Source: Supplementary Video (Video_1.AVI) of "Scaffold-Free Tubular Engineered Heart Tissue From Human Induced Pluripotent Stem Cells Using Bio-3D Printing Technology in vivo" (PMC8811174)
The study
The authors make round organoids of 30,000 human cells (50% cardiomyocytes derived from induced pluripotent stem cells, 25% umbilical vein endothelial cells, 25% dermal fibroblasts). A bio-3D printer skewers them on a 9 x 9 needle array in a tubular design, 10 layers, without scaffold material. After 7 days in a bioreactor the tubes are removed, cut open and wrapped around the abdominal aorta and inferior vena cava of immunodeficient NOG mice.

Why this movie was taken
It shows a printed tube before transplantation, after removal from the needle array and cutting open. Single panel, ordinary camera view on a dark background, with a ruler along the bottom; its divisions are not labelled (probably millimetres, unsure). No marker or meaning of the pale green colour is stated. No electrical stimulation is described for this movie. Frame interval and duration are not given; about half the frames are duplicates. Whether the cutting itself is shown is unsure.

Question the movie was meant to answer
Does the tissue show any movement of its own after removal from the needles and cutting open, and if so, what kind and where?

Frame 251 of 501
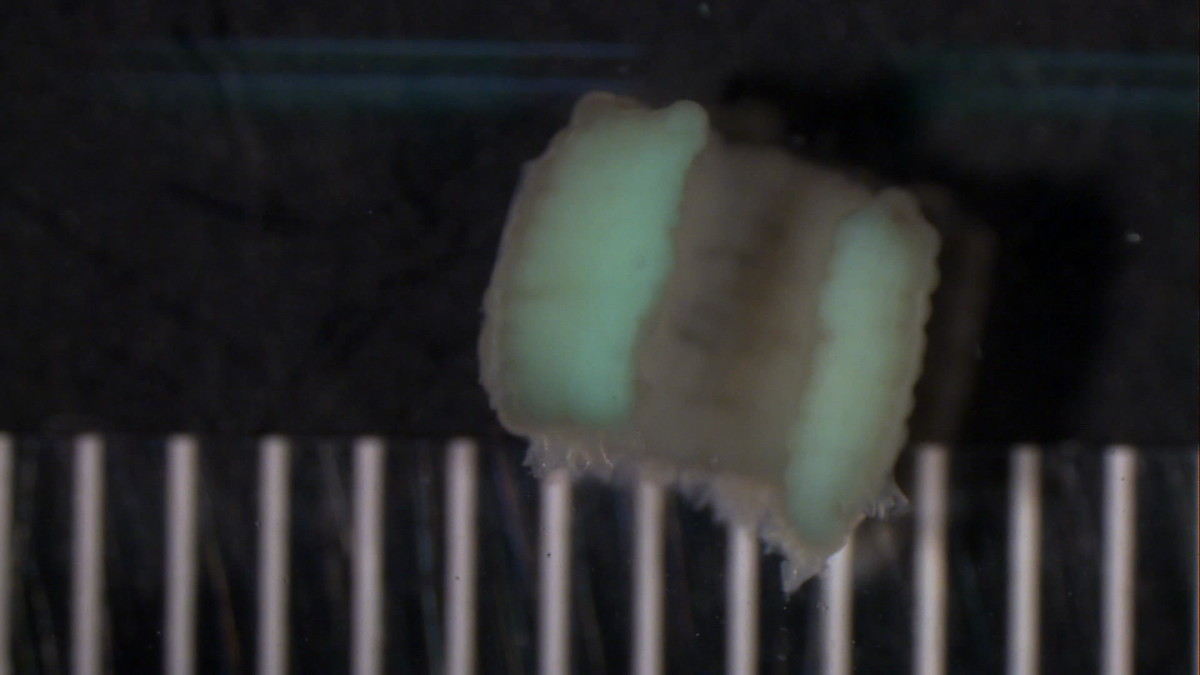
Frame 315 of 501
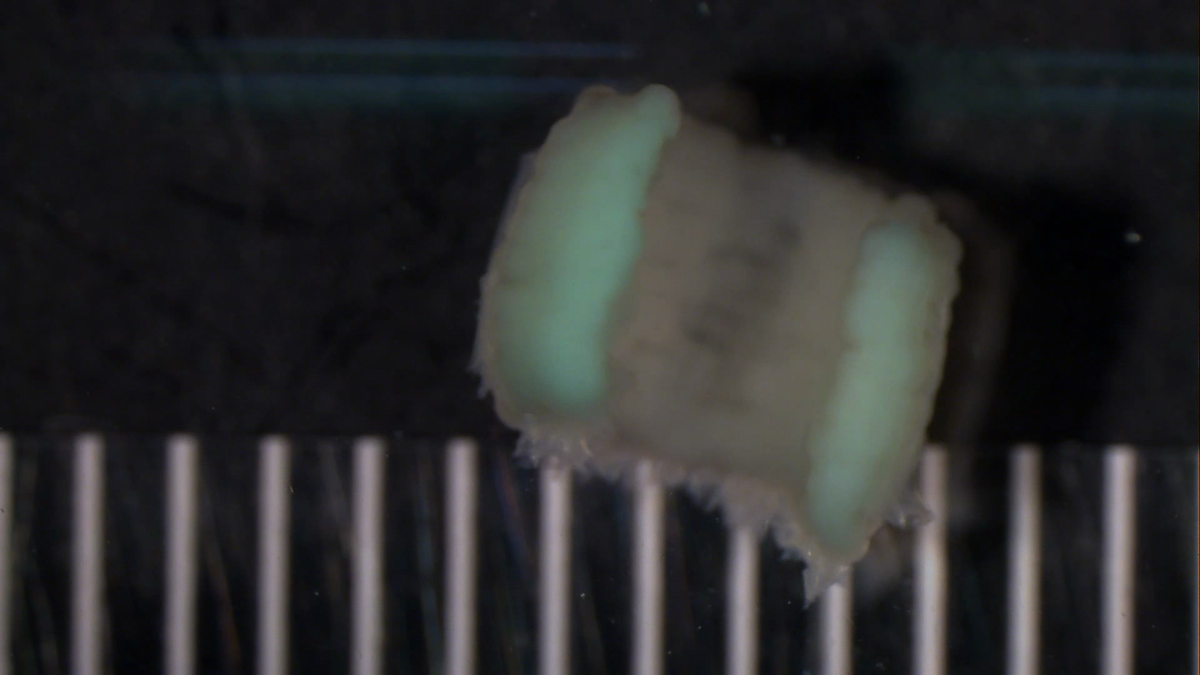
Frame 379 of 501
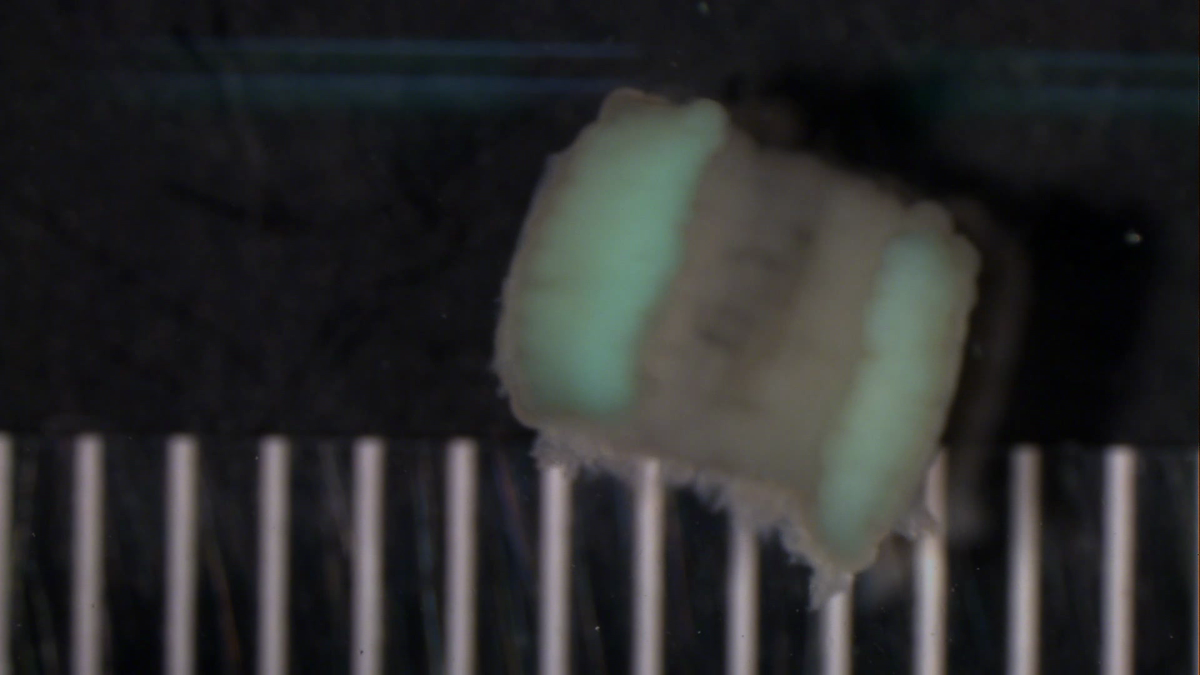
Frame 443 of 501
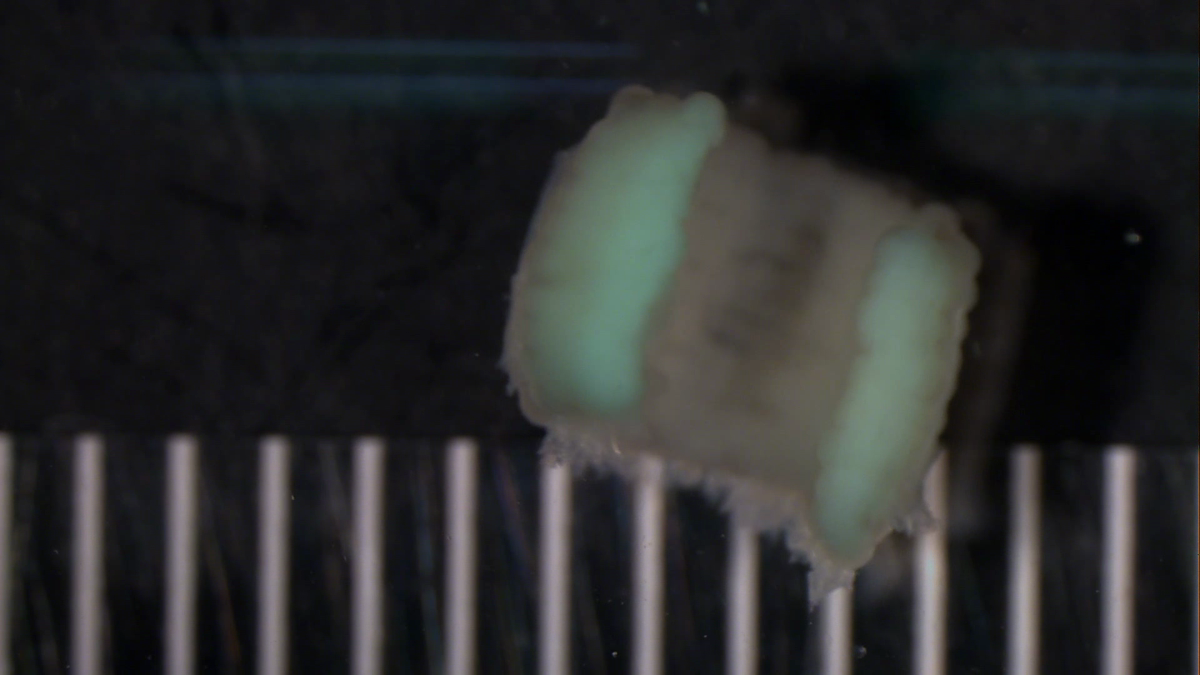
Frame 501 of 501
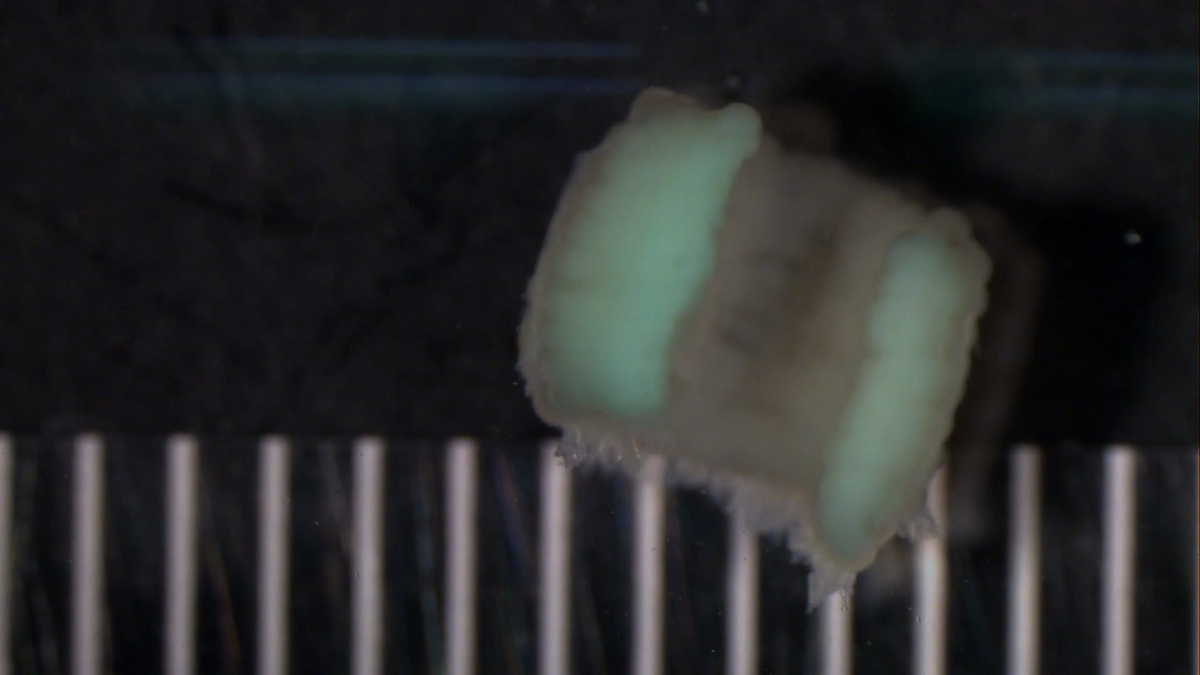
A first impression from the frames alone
The opened tissue ratchets sideways toward its narrower lip, a small step per beat. Seen: the floor marks and both outer sides end about 0.4 ruler division farther along, always the same way, about 0.03 division per beat, while the ruler and a nearby speck stay put. The closed-looking piece in frames 1-249 only shuttles and returns. Inference: the lips differ in stroke (about 0.6 against 0.25 division) and in timing (the narrow lip leads by 2-3 frames), so opening and closing do not retrace the same path. A non-reciprocal stroke with friction on the dish could produce crawling, making this an accidental walking biobot. Slow liquid flow or settling is the main alternative.

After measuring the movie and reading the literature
Opened printed heart tissue inches sideways while beating
In one clip, a printed human heart-muscle tube that had been cut open slid sideways by about 3% of a ruler division per beat, but the liquid around it was flowing partly the same way, so what moves it is not known.

What moves this tissue is untested: the clip has no pause in beating, no reversal, no turned piece and no view of the dish contact. That it moves is clear. Compared at the same beat phase, marks on the lumen floor go forward in 13 of 13 intervals at full spread and 12 of 13 at rest, the other being zero, for a total of 39 px or 0.42 ruler division. Both edges and both lips drift alike, 3.0 to 3.3 px per beat, while the ruler is fixed and the width constant. The piece slides as a whole; opening further and simple rolling do not fit.

The described stroke is also there, with smaller numbers. The wide left lip swings about 0.45 division and the narrow right lip about 0.18, the right leading by three to four frames, and the two edges trace an open loop. Such a stroke with friction could drive crawling. But the outline's midline also swings back about 10 px in each beat before its net gain of 3, so "ratchet" is not shown: a constant slide plus shuttling looks the same.

The main evidence against self-propulsion is the liquid. Of 88 particle track segments, 55 go right and down, broadly with the tissue and several times faster; 17 go up-left and 16 stand still. Particle speed falls in the last third, and the tissue slows by 6 to 27% between halves, as flow would predict. Against flow alone, within 80 px of the tissue only 14 of 33 segments go its way, and the first take shows similarly fast liquid with tissue drift at most 0.012 px per beat in 6 of 6 patches. That control is weak: its stroke is about a tenth as large and it lies differently. A rough drag estimate with assumed values suggests that a resting piece would not be carried. Beating may free the piece while tilt or flow picks the direction.

I put self-directed crawling at about a third, beat-loosened sliding with outside direction at about 40%, and passive carriage or settling at the rest. Stopping the beat and turning the piece round would decide.

The paper reports only spontaneous beating, plots explant movement and mentions no displacement. Asymmetric muscle-driven walking is established for scaffolded biobots, and contraction of similar tubes after needle removal has been filmed. What remains new is one measured displacement, in one piece and one clip.

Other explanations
1. Flow carries the tissue (about 20%). For: 55 of 88 track segments go down-right, at about 0.7-1.4 px/frame against 0.18 for the tissue; both slow late. Against: within 80 px of the tissue only 14 of 33 segments go that way, 7 go up-left and 12 are static, some perhaps tissue fringe; tissue heads about 7 degrees below horizontal (39 right, 5 down) while particles average near 45; take 1 flow moved nothing, although its direction and contact differ. Flow at tissue height is unknown.
2. Tilt or weak flow acting while beating loosens friction (about 40%). For: needs only a slight bias; same quadrant as the flow. Against: nothing in the file; tilt is unmeasured.
3. Settling or rolling after placement (about 5%). For: slight slowing, right lip sinks more than left. Against: floor and edges drift alike, width constant.
4. Camera, stage or tracking artefact (under 1%). Against: fixed ruler, shift plain in overlay and kymograph.
5. Swimming by jets (within self-propulsion). For: some strongly pulsating particles go the other way. Against: in that pulsating group 57% of 28 segments move right, and convective return flow explains the others.
A non-reciprocal stroke is neither proof nor strictly required: with solid friction, an asymmetric reciprocal stroke can also give net motion (established physics).

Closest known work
Nearest for the mechanism, opened in passages: PMC9417571, light-driven muscle biobots. It states that biobots are generally made asymmetric, with one leg shorter, and then travel toward the longer leg, and it discusses foot angle and friction. Same: asymmetric contraction with surface friction. Different: designed skeleton and stimulated muscle, with locomotion demonstrated.
Nearest for the tissue, opened in passages: PMC6296519, scaffold-free tubular cardiac constructs from a bio-3D printer, with a movie before and just after needle removal. Contraction is reported; the passages read mention no displacement, and its movie was not seen.
Listing only, not opened: PMC7265390 (tubes kept on needles, tip movement measured); PMC12021124 (soft crawler review); PMC10097414 (cites reconfigurable organisms). Xenobots walking by cardiac contraction are recalled from memory only.
Left as new: a measured net displacement of one unscaffolded, cut-open human cardiac tube. Self-propulsion is not established.

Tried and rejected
Camera drift. Widening instead of translation, and pure rolling. First floor tracker at full spread (aliased). Left fringe, lower right spike, glare and shadow boxes (locked on the ruler or hit the search limit). Locking of steps to beat phase: not separable from constant slide with a steady rhythm. Take 1 as a clean control: downgraded. Particle pulsation as a depth marker: rejected as clean evidence, since the most pulsating group is mixed (57% of 28 moving right) and may include tissue fringe. Track segments are not independent particles, and the groups were divided after seeing the tracks.

